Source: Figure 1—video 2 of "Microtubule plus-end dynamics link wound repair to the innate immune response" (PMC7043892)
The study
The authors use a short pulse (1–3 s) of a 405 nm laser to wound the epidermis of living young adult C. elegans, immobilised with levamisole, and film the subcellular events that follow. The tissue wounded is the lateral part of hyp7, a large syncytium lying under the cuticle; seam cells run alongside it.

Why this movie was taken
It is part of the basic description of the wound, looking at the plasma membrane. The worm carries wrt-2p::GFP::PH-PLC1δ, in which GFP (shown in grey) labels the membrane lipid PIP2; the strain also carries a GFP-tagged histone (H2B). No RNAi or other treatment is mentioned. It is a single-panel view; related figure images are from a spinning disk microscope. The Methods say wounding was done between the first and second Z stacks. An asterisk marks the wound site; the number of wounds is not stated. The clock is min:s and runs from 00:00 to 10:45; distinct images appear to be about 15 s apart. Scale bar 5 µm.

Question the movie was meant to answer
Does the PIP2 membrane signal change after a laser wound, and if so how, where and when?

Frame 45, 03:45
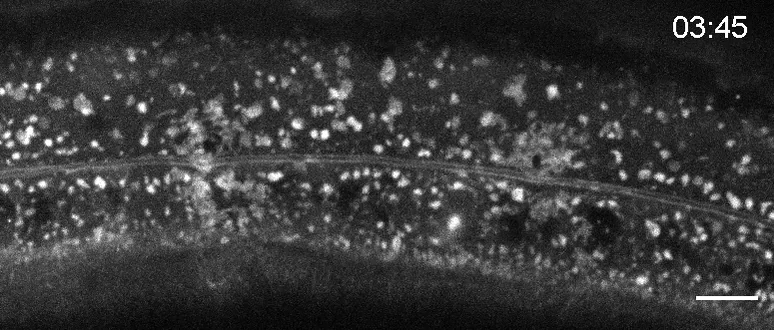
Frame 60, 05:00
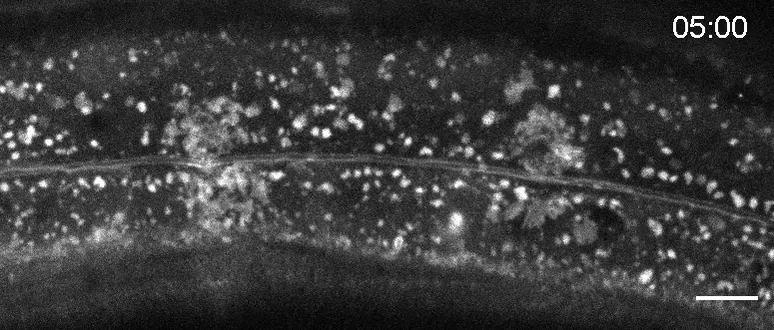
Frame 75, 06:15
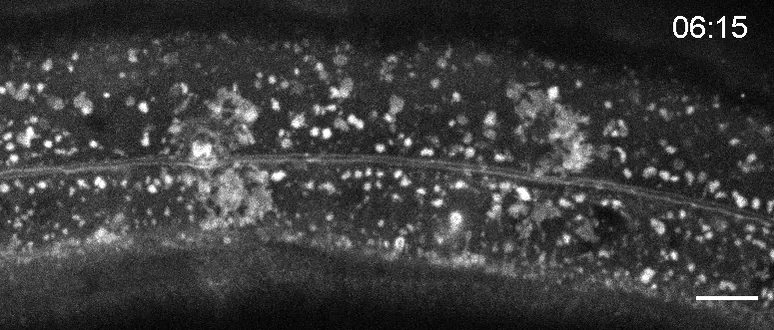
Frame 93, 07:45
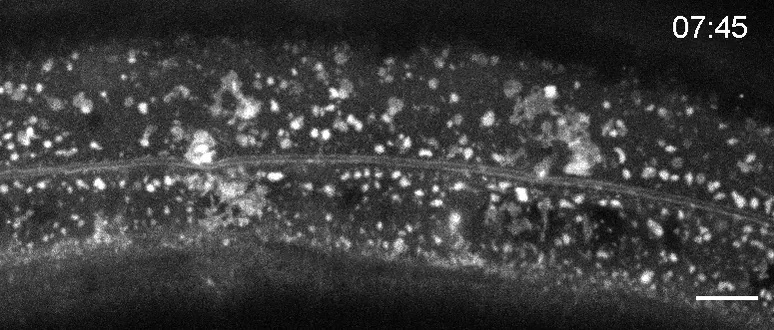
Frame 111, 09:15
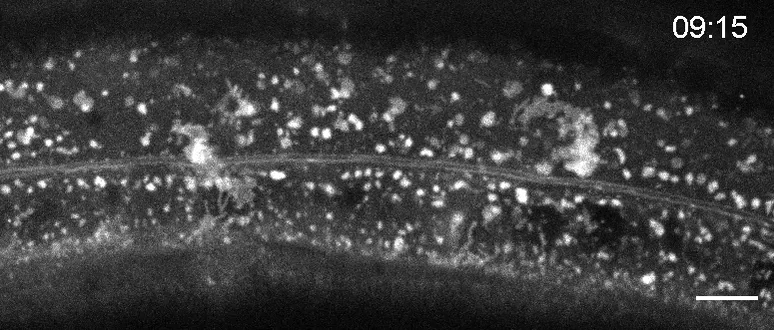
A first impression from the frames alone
Both wounds evoke a delayed, reversible mirror response across the presumed seam border. Seen: probe gathers opposite the left wound by about 02:45 and the right by about 03:00. It grows as wide as the wound-side mesh (left about 7 µm), then thins while the wound side keeps a dense remnant. Two wounds doing this with similar delay suggests a real spreading response rather than stray laser damage. Established: hyp7 flanks the seam and shares cytoplasm. Inference: a diffusing or calcium-driven signal passes under or around the seam and triggers membrane folding or PIP2 synthesis in unpunctured membrane. It may mark a response that needs no hole.

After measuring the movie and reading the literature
Wound response appears beyond the seam cells
In one worm, at two of two laser punctures made close to the strip of seam cells, a membrane-lipid signal gathered on both sides of that strip over the same few minutes and later faded on the far side, most simply because the punctured skin cell continues around the strip.

The observation holds at 2 of 2 wounds in 1 worm. After laser holes made just above the double seam line, GFP::PH-PLC1δ gathers below the line opposite each hole and then declines. Relative to unwounded stretches, the left far side climbs from 1.04 to 1.94, half-rise 3:30, half-fall 8:45, ending at 1.15 against 1.19 before the wound. The right climbs from 0.61 to 1.25, half-rise 4:00, half-fall 8:00. Two unwounded stretches stay flat and drift is small. The right patch is weaker, includes recovery from the initial signal loss, and its area rises again late, so clean reversal is shown at the left only.

'Delayed mirror' needs correcting. The far side lags only the first rim gathering at 0:45-1:15; the broad mesh on the wounded side reaches half-rise at 4:00 at both wounds. I had first thought of one disc centred on each hole. A further test went against that: at 3-5 µm from the hole the far side is earlier and fuller than the wounded side, at both wounds, for three assumed centres and two thresholds. The response is therefore biased toward the seam, or its true centre is nearer the seam than the asterisk.

Other evidence that responses span the seam is suggestive. Figure 1B shows calcium beyond the labelled seam 4 s after wounding, with the seam still dark. Actin rises on both sides of a dark gap at two wounds, half-rise about 5 min, but those asterisks lie on or beside the gap, so it is not a clean repeat. EB1, probably in the same worm, behaves likewise. The single CAAX wound near its lines, about 4 µm off, shows no far patch. Figure 1 supplement 1B shows no obvious one with moesin at 20 min.

The best account, about 60%, is a local response in hyp7, which is continuous around the narrow seam, at holes only 1-2.5 µm from it. Unseen low-level laser injury across the line (about 20%) or relay by seam cells (about 12%) would also explain the asymmetry. No dye, dose series, junction marker or combined calcium imaging exists to decide. Cause, and PIP2 synthesis against folded membrane, are untested.

The paper describes PIP2 loss and reorganisation around the wound, not the far side, and its panel stops at 2:30. Meng 2023 reports PIP2 generation at such wounds without mention of the seam. What remains new is small: an undescribed, transient far-side patch in one worm.

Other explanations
1. Laser light or heat also injured seam or far-side membrane, so the effective damage centre lies nearer the seam than the asterisk (about 0.2, raised after). For: far side earlier at matched radius; ROI 1.7-2.1 µm wide, holes very close, left lines distorted. Against: no far-side hole at 00:15; onset minutes later. Injury without a hole cannot be excluded.
2. A separate response relayed by or from the seam (about 0.12). For: bright signal on the left lines from 0:45, before the far patch, and the same asymmetry. Against: no seam-specific marker; right lines show little.
3. Only local recovery after probe loss (about 0.05). For: part of the right-side rise from 0.61. Against: both overshoot their pre-wound level, then fall.
4. Drift, focus, bleaching or scaling (about 0.03). Against: drift small, same-frame controls flat, 2 of 2 wounds.
Compatible with any of these: vesicles or folded membrane entering focus rather than more PIP2. A single view cannot tell; Fig 1D shows vesicles 2 µm deeper.

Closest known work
Nearest, PMC7043892 (source, opened): same movie; calcium beyond the seam in Fig 1B and actin beyond a line in Fig 2D. Left as new: the minutes-later, transient PIP2-probe patch beyond the seam at 2 wounds.
Nearest other, PMC10176212, Meng 2023 (opened by keyword): PIP2 generated at C. elegans epidermal wounds through PI4P and PPK-1; same tissue and lipid; no hit for 'seam' or 'opposite'.
PMC7855202, review 2021 (opened by keyword): hyp7 as one giant cell; no hit for 'seam'.
PMC13762749, ESCRT-III 2026 (opened by keyword): circumferential assembly at large wounds; no hit for 'seam'.
PMC5053806: listing only, not opened.

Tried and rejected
My earlier claim of one disc centred on the hole with no crossing difference is withdrawn: a check shows the far side earlier at 3-5 µm for both wounds. Onset maps in a check used a seam trace that wandered near the left wound; seam re-anchored by hand in checks. Brightness-based asterisk detection found nothing, so positions were read from frames and varied in a check. The actin movie as an independent repeat is downgraded, because its asterisks lie on or beside the gap. CAAX wound about 4 µm from the lines with a patch of 2-3 µm radius: no far patch; different marker, 1 wound. Delay against wound distance cannot be plotted with two similar distances. Searches for repair crossing the seam found nothing closer.

